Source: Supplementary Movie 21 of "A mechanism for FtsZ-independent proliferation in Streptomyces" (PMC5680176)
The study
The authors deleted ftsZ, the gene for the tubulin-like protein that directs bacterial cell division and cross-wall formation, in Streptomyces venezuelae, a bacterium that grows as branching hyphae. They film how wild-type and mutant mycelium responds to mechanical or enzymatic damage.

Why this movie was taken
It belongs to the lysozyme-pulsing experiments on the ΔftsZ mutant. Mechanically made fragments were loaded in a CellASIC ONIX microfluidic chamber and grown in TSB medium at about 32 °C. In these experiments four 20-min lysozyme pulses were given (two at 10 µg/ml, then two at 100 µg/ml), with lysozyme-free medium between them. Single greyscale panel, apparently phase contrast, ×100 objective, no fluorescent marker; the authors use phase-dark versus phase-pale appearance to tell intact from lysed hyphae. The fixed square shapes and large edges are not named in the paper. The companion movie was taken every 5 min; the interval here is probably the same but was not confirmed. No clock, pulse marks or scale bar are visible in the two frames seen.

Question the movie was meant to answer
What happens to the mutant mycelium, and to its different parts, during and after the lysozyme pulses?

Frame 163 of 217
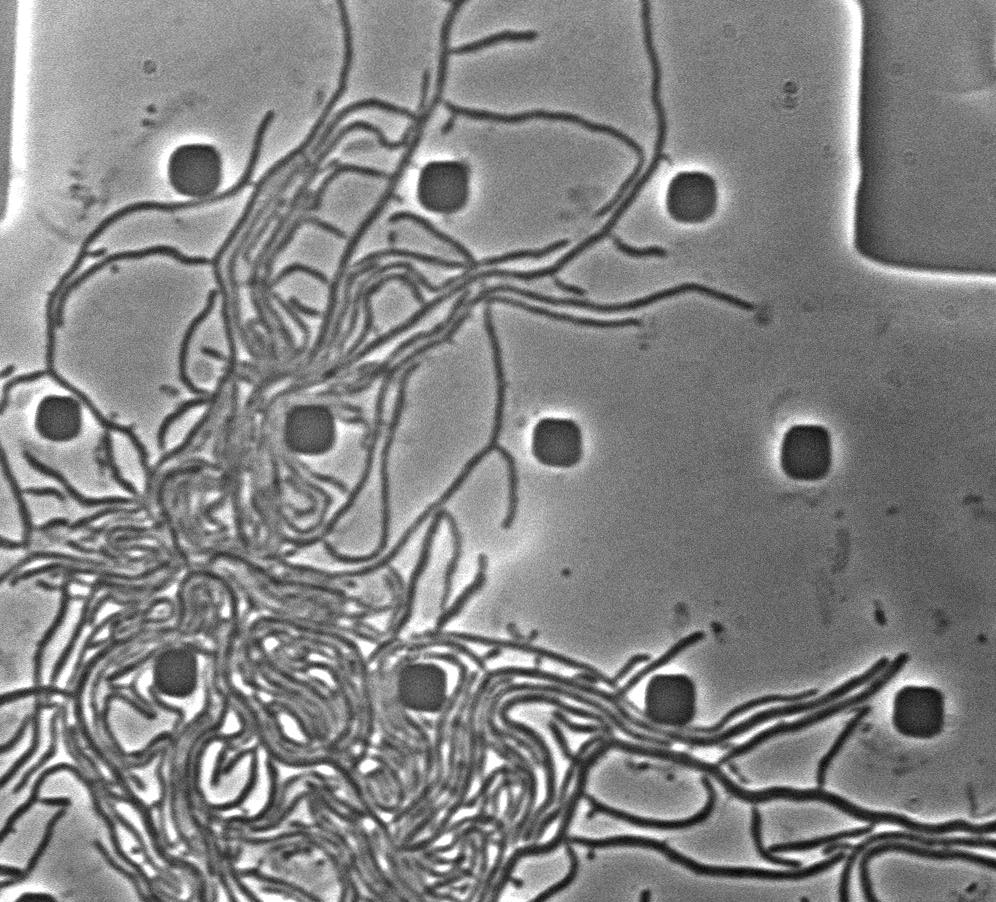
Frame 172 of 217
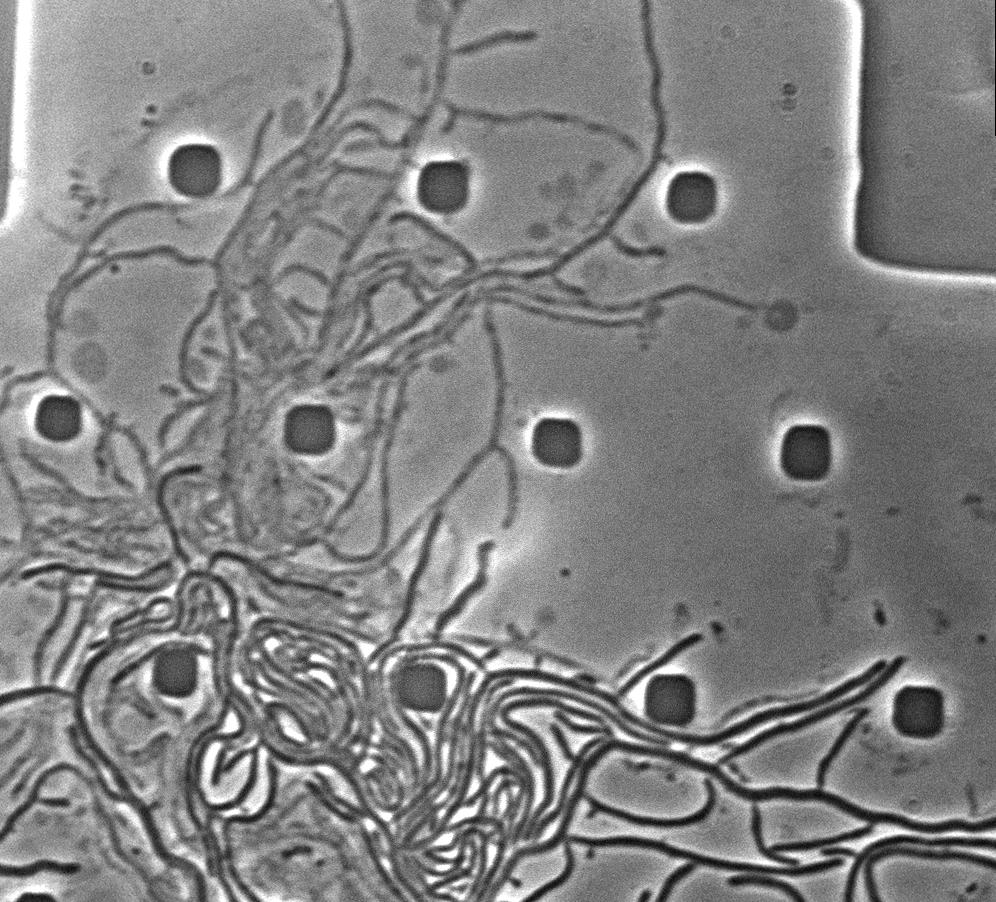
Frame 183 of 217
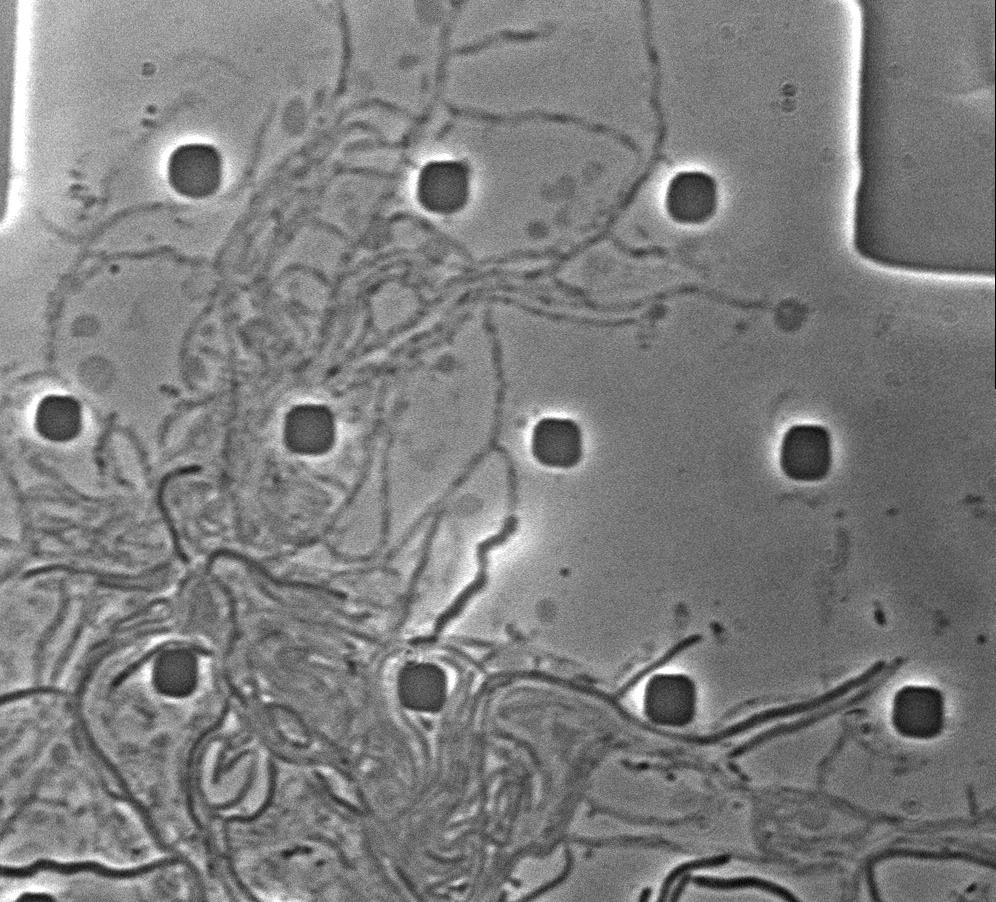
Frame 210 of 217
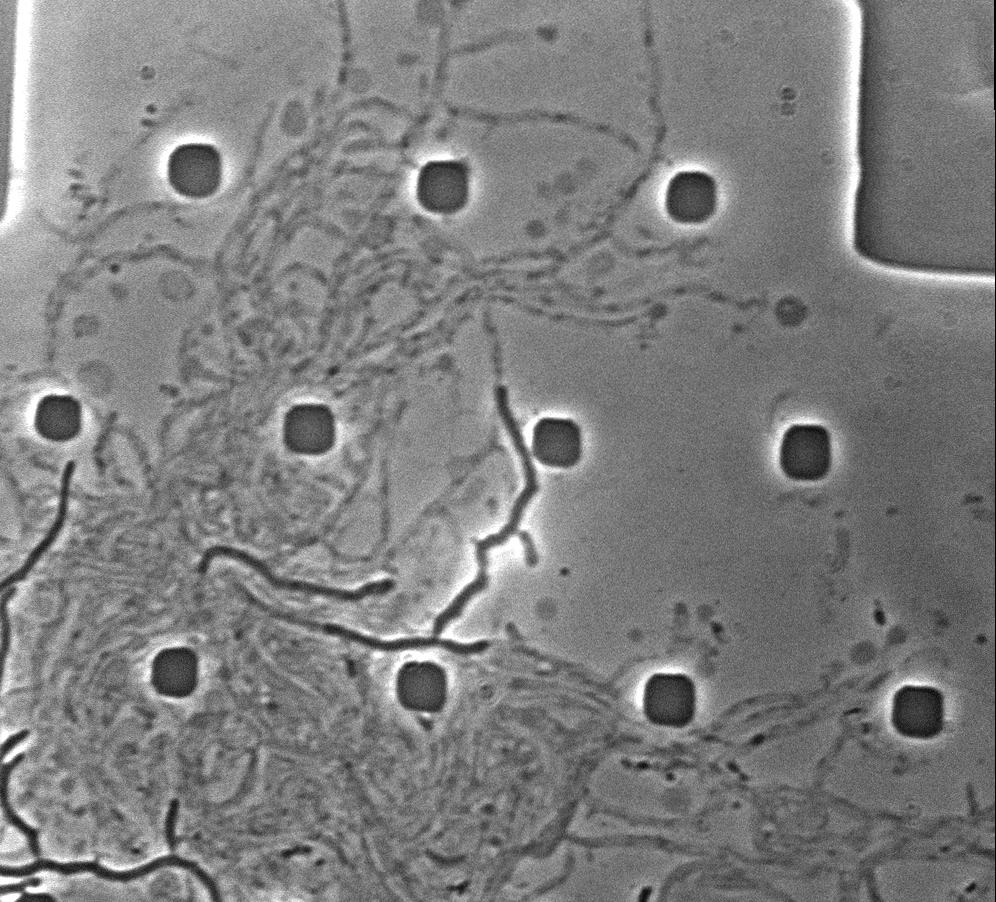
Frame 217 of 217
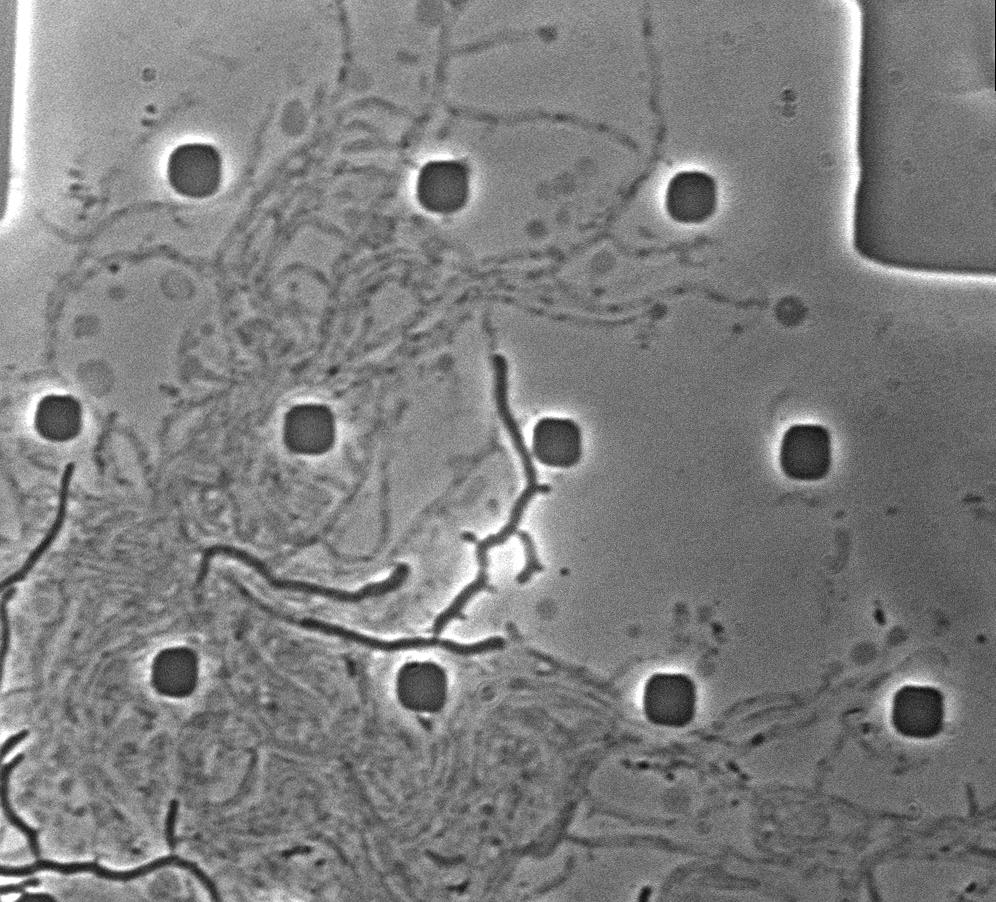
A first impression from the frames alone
A survivor may be regrowing inside an emptied hypha. In the close-ups the broad dark end of this strand advances inward step by step between frames 192 and 217. It moves along a thin grey line that already lies ahead of it and matches its course. The zigzag's upper tip likewise takes up the course of the pale arching hypha (204-217). Following an old outline this closely could mean the living compartment pushes new wall into the empty sacculus next to it, as intrahyphal growth does in filamentous fungi. It could also mean growth alongside a ghost, because hyphae here followed neighbours before lysis. Growth inside would give a simple way to recolonise dead mycelium from a sealed cross-membrane.

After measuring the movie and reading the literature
Regrowing hypha may shove dead remains ahead
In one surviving bacterial thread, dead remains lying in line with two of its three regrowing ends slid forward as those ends grew, which fits pushing from outside better than growth inside an empty tube, although contact and force were not tested.

After lysozyme emptied most of this ΔftsZ mycelium, a zigzag branch survived, the one the authors show in Fig. 3a, and regrew from its upper end and base. The first reader saw the strand growing left from the base follow a pale line, and proposed growth inside an emptied hypha. That would need a wall label or z-sections, which do not exist here, so inside versus outside is judged indirectly.

The co-linearity is real. But plotting the straightened path against time shows what stills hide: the line moves. A dark spot in it held its place until frame 189, then travelled as the living tip, some 90 px behind, reached the line's near end. For four frames they moved alike; later the spot ran at about 60% of the tip's speed. Strips alongside stayed still, and Movie 20, a separate encoding of the same event, shows the same tracks. The parent's remnant on the right was likewise displaced outward as the right tip emerged, and that tip later veered off its line. The upper tip met a continuous ghost from the side and its beads did not move. So ghosts moved at two of three ends of one survivor. A blind scan of 609 overlapping ghost windows found three movers: one on each of these two ghosts and one probable mismatch.

My reading is that tips meeting loose ghosts end-on displace them. The motion and its timing are seen; contact, force and compression are inferred. One test went against simple pushing: after frame 195 tip and spot speeds are uncorrelated, and a late tip burst has no counterpart in the spot. Soft coupling could explain this, as could ghosts sliding for another reason after their neighbours lysed, so I hold pushing at about 60%. A piston inside a tight sleeve at the left end remains possible, about 12%: the hypha is as wide as or wider than most of the line, and the other two tips are seen outside ghosts. A living leader is unlikely because the line was there, static and separate, beforehand.

The paper reports regrowth from these sites; Fig. 3a ends before the encounter, Supplementary Fig. 5b shows another survivor, and the Fig. 5 model draws regrowth free of the ghost. Four independent pulsing movies offered no comparable end-on encounter. Searches found no Streptomyces report, but only the source was opened. With one survivor, interest is modest.

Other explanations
1. Intrahyphal growth at the left end, the tip acting as a piston driving lysed contents along a stationary sleeve: about 12%. For: co-axial path; only the line moves; contents need not follow tip speed exactly. Against: hypha as wide as or wider than most of the line ahead; no flanking edges seen (no positive control for a sleeve, so weak); at the other two ends the tip is seen outside a ghost.
2. The grey leader is a thin or out-of-focus living part of the strand: about 10%. For: it moves and becomes more distinct. Against: present, separate and static before the tip arrived.
3. Ghost sliding for another reason (relaxation after neighbours lysed, medium flow), tip merely following: about 13%. For: lysis of neighbours at about 181-187; no speed correlation after 195. Against: motion is outward in opposite directions at the two ends, starts at different times (about 190 and 198-201) and is absent in nearly all other windows.
4. Artefact: about 5%. Drift excluded by pillars and static neighbours; codec unlikely given Movie 20; halo could shift apparent edges on the right but not a spot 63-91 px ahead on the left.
Growth beside a static ghost fits the upper tip only.

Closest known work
Nearest paper opened: PMC5680176 (source). Same: this survivor and regrowth from its branch base and upper part. Left as new: the ghosts in line with two of its ends move as those ends grow. No other paper was opened. From abstract openings only: PMC4990651 (cross-membranes in S. coelicolor), PMC1249576 (death and regrowth in S. antibioticus mycelium), PMC10117723 (Streptomyces regrowth into phage lysis zones), PMC4371639 (Candida tips meeting obstacles), PMC5519613 (survival of dissected fungal compartments). None, in what was seen, describes tips displacing dead hyphae. Intrahyphal hyphae in fungi are established knowledge; searches returned no Streptomyces report.

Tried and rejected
Tile displacement maps were too coarse for the thin line. Automatic tip thresholds failed on the upper path and on the right path after frame 207 because of halo or path mismatch; those statements rest on profiles and images. Some windows in the speed table gave negative or weakly correlated values, and three hand-picked windows on the left line gave mixed signs and correlations in the later scan: leftward in most steps, with isolated rightward values. The dark-spot track was preferred. Some windows in the scan had large summed shifts (95th percentile 13 px, maximum 56), so its noise is not negligible. Bottom-left survivors showed no clear end-on contact. Pixel size was not calibrated.

